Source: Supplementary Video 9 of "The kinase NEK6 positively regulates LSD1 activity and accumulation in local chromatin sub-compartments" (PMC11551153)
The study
The authors ask how NEK6 affects LSD1 in mammalian cells, and whether phase separation contributes to where the two proteins sit in the nucleus. They combine biochemistry, droplet assays and a light-controlled oligomerization tool, the Corelet system, in living cells.

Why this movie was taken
Transiently transfected HEK293 cells express two modules: a nuclear ferritin core carrying EGFP and iLID, and a protein of interest fused to mCherry and SspB. Blue light makes iLID bind SspB, bringing many copies of the protein onto each core. The supplement lists the protein here as LSD1 (catalytically inactive K661A, full-length, in the Corelet experiments); the main text is less explicit, so NEK6 cannot be fully excluded. Blue light (488 nm) was given for 20 s, then removed. Red is the mCherry fusion; the EGFP core is not shown. Single panel, live confocal imaging. The supplement gives 5 s intervals over 2 min, the methods 2 s; neither clearly fits the 13 frames. No clock or scale bar is visible in the frames checked.

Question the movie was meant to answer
How is the mCherry-tagged protein distributed in the nucleus after blue light is removed, and does this change with time?

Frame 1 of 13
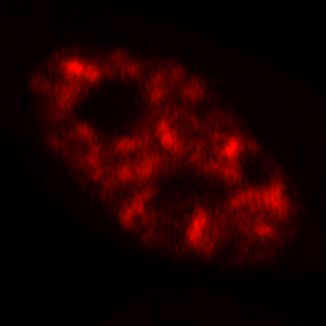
The mCherry fusion, most likely catalytically inactive LSD1, is concentrated in the nucleus of this HEK293 cell and unevenly spread through the nucleoplasm. LSD1 normally works on chromatin, where with partners such as CoREST it removes methyl groups from histone H3 lysine 4 (PMC4446439); the K661A mutation blocks that chemistry but leaves binding to partners such as GFI1 intact (PMC5896174). In the Corelet system, blue light makes iLID on each ferritin core capture SspB, so many copies gather on one particle, and if they attract one another strongly enough, the loaded cores can condense. In the dark iLID relaxes and releases its cargo, and in other work Corelet droplets dissolved once the light stopped (PMC8924372). The movie asks whether these assemblies also disperse.

At this point the protein fills irregular, partly connected patches, several much brighter than the dim nucleoplasm between them, and it is nearly absent from the cytoplasm. It is also excluded from two large compartments and a smaller one near the nuclear edge, probably nucleoli. The elongated, ragged patches do not look like round liquid droplets, though blur could hide small ones. This movie has no pre-light frame or core channel. In the study's companion LSD1 movie, a nearly smooth nuclear pool breaks into similar ragged patches, shared by cores and LSD1, under blue light, so most of the pattern here is probably light-induced, with some LSD1 perhaps already enriched on chromatin.

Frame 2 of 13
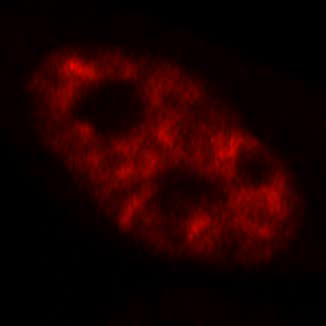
The mCherry fusion is becoming more evenly spread through the nucleoplasm: the brightest patches dim, while the weak regions between them fill in. Bleaching alone would dim both, so this fits protein leaving the patches and spreading through the nucleus, as expected if iLID is relaxing in the dark and freeing SspB-tagged copies from the cores. Freed protein could cross a nucleus in seconds, so release or unbinding from chromatin would probably set the pace. A small focus shift could also soften the patches, and one interval cannot exclude it.

The loss is partial. The main patches, including those beside the nucleolus-like compartments, stay in place at lower contrast, with no sign of fusing or rounding up. The protein left there may still be core-bound, or held by chromatin or nuclear partners independently of light. All three compartments still exclude the fusion, so its spread remains confined to the surrounding nucleoplasm.

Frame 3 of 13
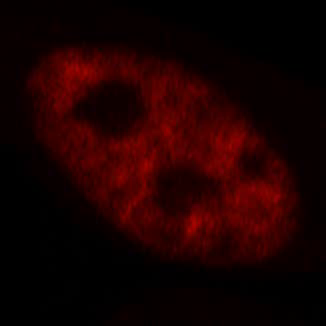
The mCherry fusion keeps leaving its dense patches and spreading through the nucleoplasm. Most patches, including those at both nuclear ends and beside the smallest nucleolus-like compartment, now keep only about a third to two-fifths of their starting excess over the typical nucleoplasm, but still stand out at roughly 1.6 to 1.8 times its level. The weak gaps between them fill further while total nuclear signal hardly changes. A second step in the same direction strengthens the case for dispersal as iLID relaxes and cores shed their cargo. The excluded areas shrink as their dim margins fill, most clearly around the smallest compartment and the second large one, so protein is probably returning to zones around nucleoli, although a small focus shift could add to this.

Patches fade where they stand rather than merging or moving together, as expected if molecules leave sites one by one. The loss is uneven: a smaller, sharp patch beside the second large compartment lags in this step, keeping about half its excess. Protein there may unbind more slowly, or chromatin and partner proteins may hold it, but one step is too little to tell. The large compartments still exclude the fusion from their interiors, so dispersal has not given it access to them.

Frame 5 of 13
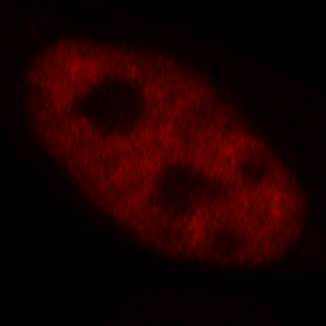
The mCherry fusion comes closer to an even nucleoplasmic pool, as the remaining enrichments lose protein. The lagging patch beside the second large nucleolus-like compartment drops sharply in the first step, back in line with the others, and then persists as a faint streak. Its lag lasted only one step, which argues against a stable, light-independent anchor there. Moderate enrichment also remains at both nuclear ends and beside the smallest compartment, about one and a half times the typical nucleoplasm, and some of it may be chromatin-bound.

Dispersal is slowing: both steps lower the contrast by a similar, small amount, far less than either earlier step, as expected once most releasable copies have left the cores. The dim regions still gain as the bright ones lose, and total nuclear signal falls by only about one percent, so bleaching need not be invoked. A fourth excluded area, probably another nucleolus, has become distinct near the nuclear edge. It lies within a zone that was dim from the start, so it probably shows now because its surroundings have filled in while it has not; the shifting nuclear outline means a changed optical plane could also contribute.

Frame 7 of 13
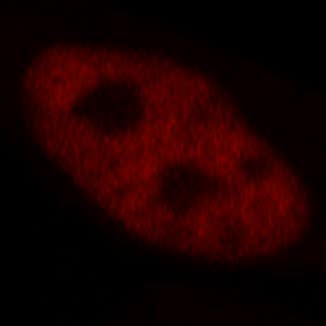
The mCherry fusion has nearly reached a uniform nucleoplasmic pool, and redistribution has slowed to small changes. The remaining streak beside the large nucleolus-like compartment and the small peak near the nuclear end flatten further, mostly in the first step, while the second step changes little beyond grain-level flicker. The general nucleoplasm stays about as bright as before, so bleaching looks minor over this interval. The plateau fits cores that have probably lost most of their light-captured cargo, leaving LSD1 free or exchanging briefly with chromatin. Slight enrichment near both nuclear ends could be weak chromatin binding or simply a thicker part of the nucleus.

The two large compartments still exclude the protein. The fourth excluded area near the edge, distinct two frames ago, is now shallow and ill-defined, while the nuclear outline has shifted again. That supports a drifting optical plane over protein entering a nucleolus.

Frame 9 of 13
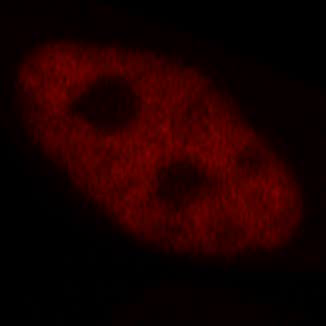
The mCherry fusion stays dispersed through the nucleoplasm, with no large redistribution and no lasting return of the patches. The faint enrichment between the second large nucleolus-like compartment and the nuclear edge brightens slightly for one step and then blends into its surroundings, a flicker barely above the grain that more likely reflects the optical plane than renewed clustering. Contrast has almost stopped falling, so the assemblies do not seem to have hardened into a lasting state. The protein is probably mostly off the cores and exchanging quickly with chromatin, although cores too small to resolve could still carry some of it.

The nucleus and its compartments shift together in both steps, so the cell or stage moved rather than the protein flowing. The smallest compartment becomes a little shallower and the side extension of the second large one fainter, while the first stays sharply excluded. These differences are small, and a slightly different optical plane explains them better than selective entry into nucleoli.

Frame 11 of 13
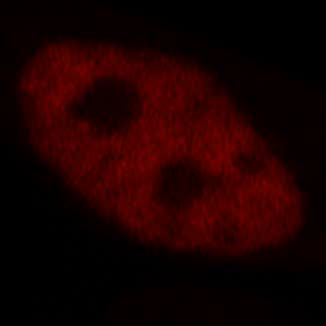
The mCherry fusion remains a broadly dispersed nucleoplasmic pool, with no patch re-forming and only a very slight further loss of contrast. Visible dispersal therefore appears nearly finished, though this signal cannot tell free LSD1 from protein still riding on scattered single cores. A steady average does not mean still molecules: LSD1 is probably diffusing and binding chromatin briefly, with arrivals and departures balanced. The nucleoplasm keeps nearly the same brightness, so bleaching or export from the nucleus is not noticeably draining the pool.

The smallest nucleolus-like compartment looks somewhat clearer again than in the previous view, though still much shallower than at the start, and the side extension of the second large one fades and then returns. Such small reversals favour a wandering optical plane, since protein entering nucleoli would not be expected to leave so readily. Both large compartments exclude the fusion throughout, as expected if their dense interior offers LSD1 few binding partners, though the movie cannot show why it stays out.

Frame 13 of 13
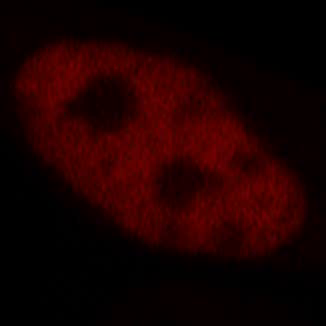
The mCherry fusion ends the movie as a dispersed nucleoplasmic pool, with no bright patch returning. A faintly richer zone lies between the second large nucleolus-like compartment and the smallest one, but it hardly exceeds the grain and resembles weak chromatin enrichment or a thicker region more than a new condensate. Total signal ends within about one percent of its starting value, so the protein has mainly been redistributed rather than lost.

The fourth excluded area near the edge is distinct for one step, together with another small dark spot along the same edge, and both are fainter in the last frame while the nuclear outline shifts. Such brief appearances fit a moving optical plane, and both large compartments keep the protein out.

Overall, the uneven starting distribution relaxes early and then plateaus, consistent with reversible, light-dependent clustering. The final pool is not perfectly featureless: a faint pattern, about an eighth as strong as at the start, still resembles the original patches. That trace could be LSD1 on chromatin, cargo still held on cores, or nuclear structure. The core channel and an unlit control would be needed to tell them apart.

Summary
In the Corelet system, blue light makes iLID on ferritin cores capture the SspB-tagged mCherry fusion, listed as LSD1 K661A. Crowding many copies on each core can drive condensation if the copies attract one another. In the dark iLID relaxes and lets them go. In frame 1 the fusion fills irregular, partly connected patches in the nucleoplasm. By frame 3 the patches have faded where they stood to roughly a third to a half of their excess while the gaps filled in, and by frame 7 the pool is nearly even. It stays so through frame 13, with no bright patch re-forming and total signal within about 5% of the start. Two large nucleolus-like compartments exclude the protein throughout. Freed copies probably diffuse and bind chromatin briefly.

Patch contrast halves in about 1.2 frames. No clock is visible: that is about 2 or 6 s at the stated 2 s or 5 s intervals, or 12 s if 13 frames span 2 min. Frame 1 may not mark the moment light was removed.

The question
The protein starts in patches and becomes almost uniform in the nucleoplasm, outside the nucleolus-like compartments, so its distribution does change with time. Frames 1 to 3 show about three quarters of the change, frames 3 to 7 nearly all the rest, and frames 9 to 13 a plateau. The movie answers this descriptive question clearly for one nucleus, and the study's second LSD1 movie shows the same dispersal, somewhat slower per frame. Cause and rate are answered only in part. Dispersal fits reversible, light-dependent clustering, and in a companion LSD1 movie similar patches form from a nearly smooth pool under blue light. Yet here there is no pre-light frame, core channel or unlit control, the focus drifts, and the interval is uncertain. It cannot show whether the protein has left every core, or prove phase separation. The fusion's identity rests on the supplement, though the ragged patches match the companion LSD1 movie rather than the NEK6 one.

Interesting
First, the patches are ragged and fade without visibly rounding or fusing. In the companion NEK6 movie the same cores give compact, round spots, so core crowding alone does not set the shape. LSD1's chromatin binding may template or confine its assemblies, or they may be gel-like. Fairly sure of the shapes, unsure of the cause; higher-resolution imaging with a DNA label, plus FRAP under sustained light, would test this.

Second, the nuclear margin and the surroundings of the second large nucleolus-like compartment look depleted in frame 1 and fill by frames 3 to 7. The margin also empties in the companion LSD1 and NEK6 movies under light, and refills in the other LSD1 dissolution movie, so this is probably not special to LSD1. Dense heterochromatin often lies at the margin (PMC10649103), and nuclear condensates prefer low-density chromatin (PMC11574006), so clustering may draw protein out of it. Moderately sure of the refilling, less of the cause; z-stacks with a heterochromatin marker, before and after light, would decide.

Third, the dispersed pool keeps a faint trace of the starting pattern, about an eighth of its strength. In the companion LSD1 assembly movie, the weak unevenness of the first frame already resembles the later patches, much more than for NEK6. LSD1 patches may therefore grow on sites where chromatin already holds it. Tentative, because the second dissolution movie ends with no such trace and fixed nuclear structure could mimic one; repeated light cycles with a CoREST-binding mutant and an SspB-mCherry control would test it.

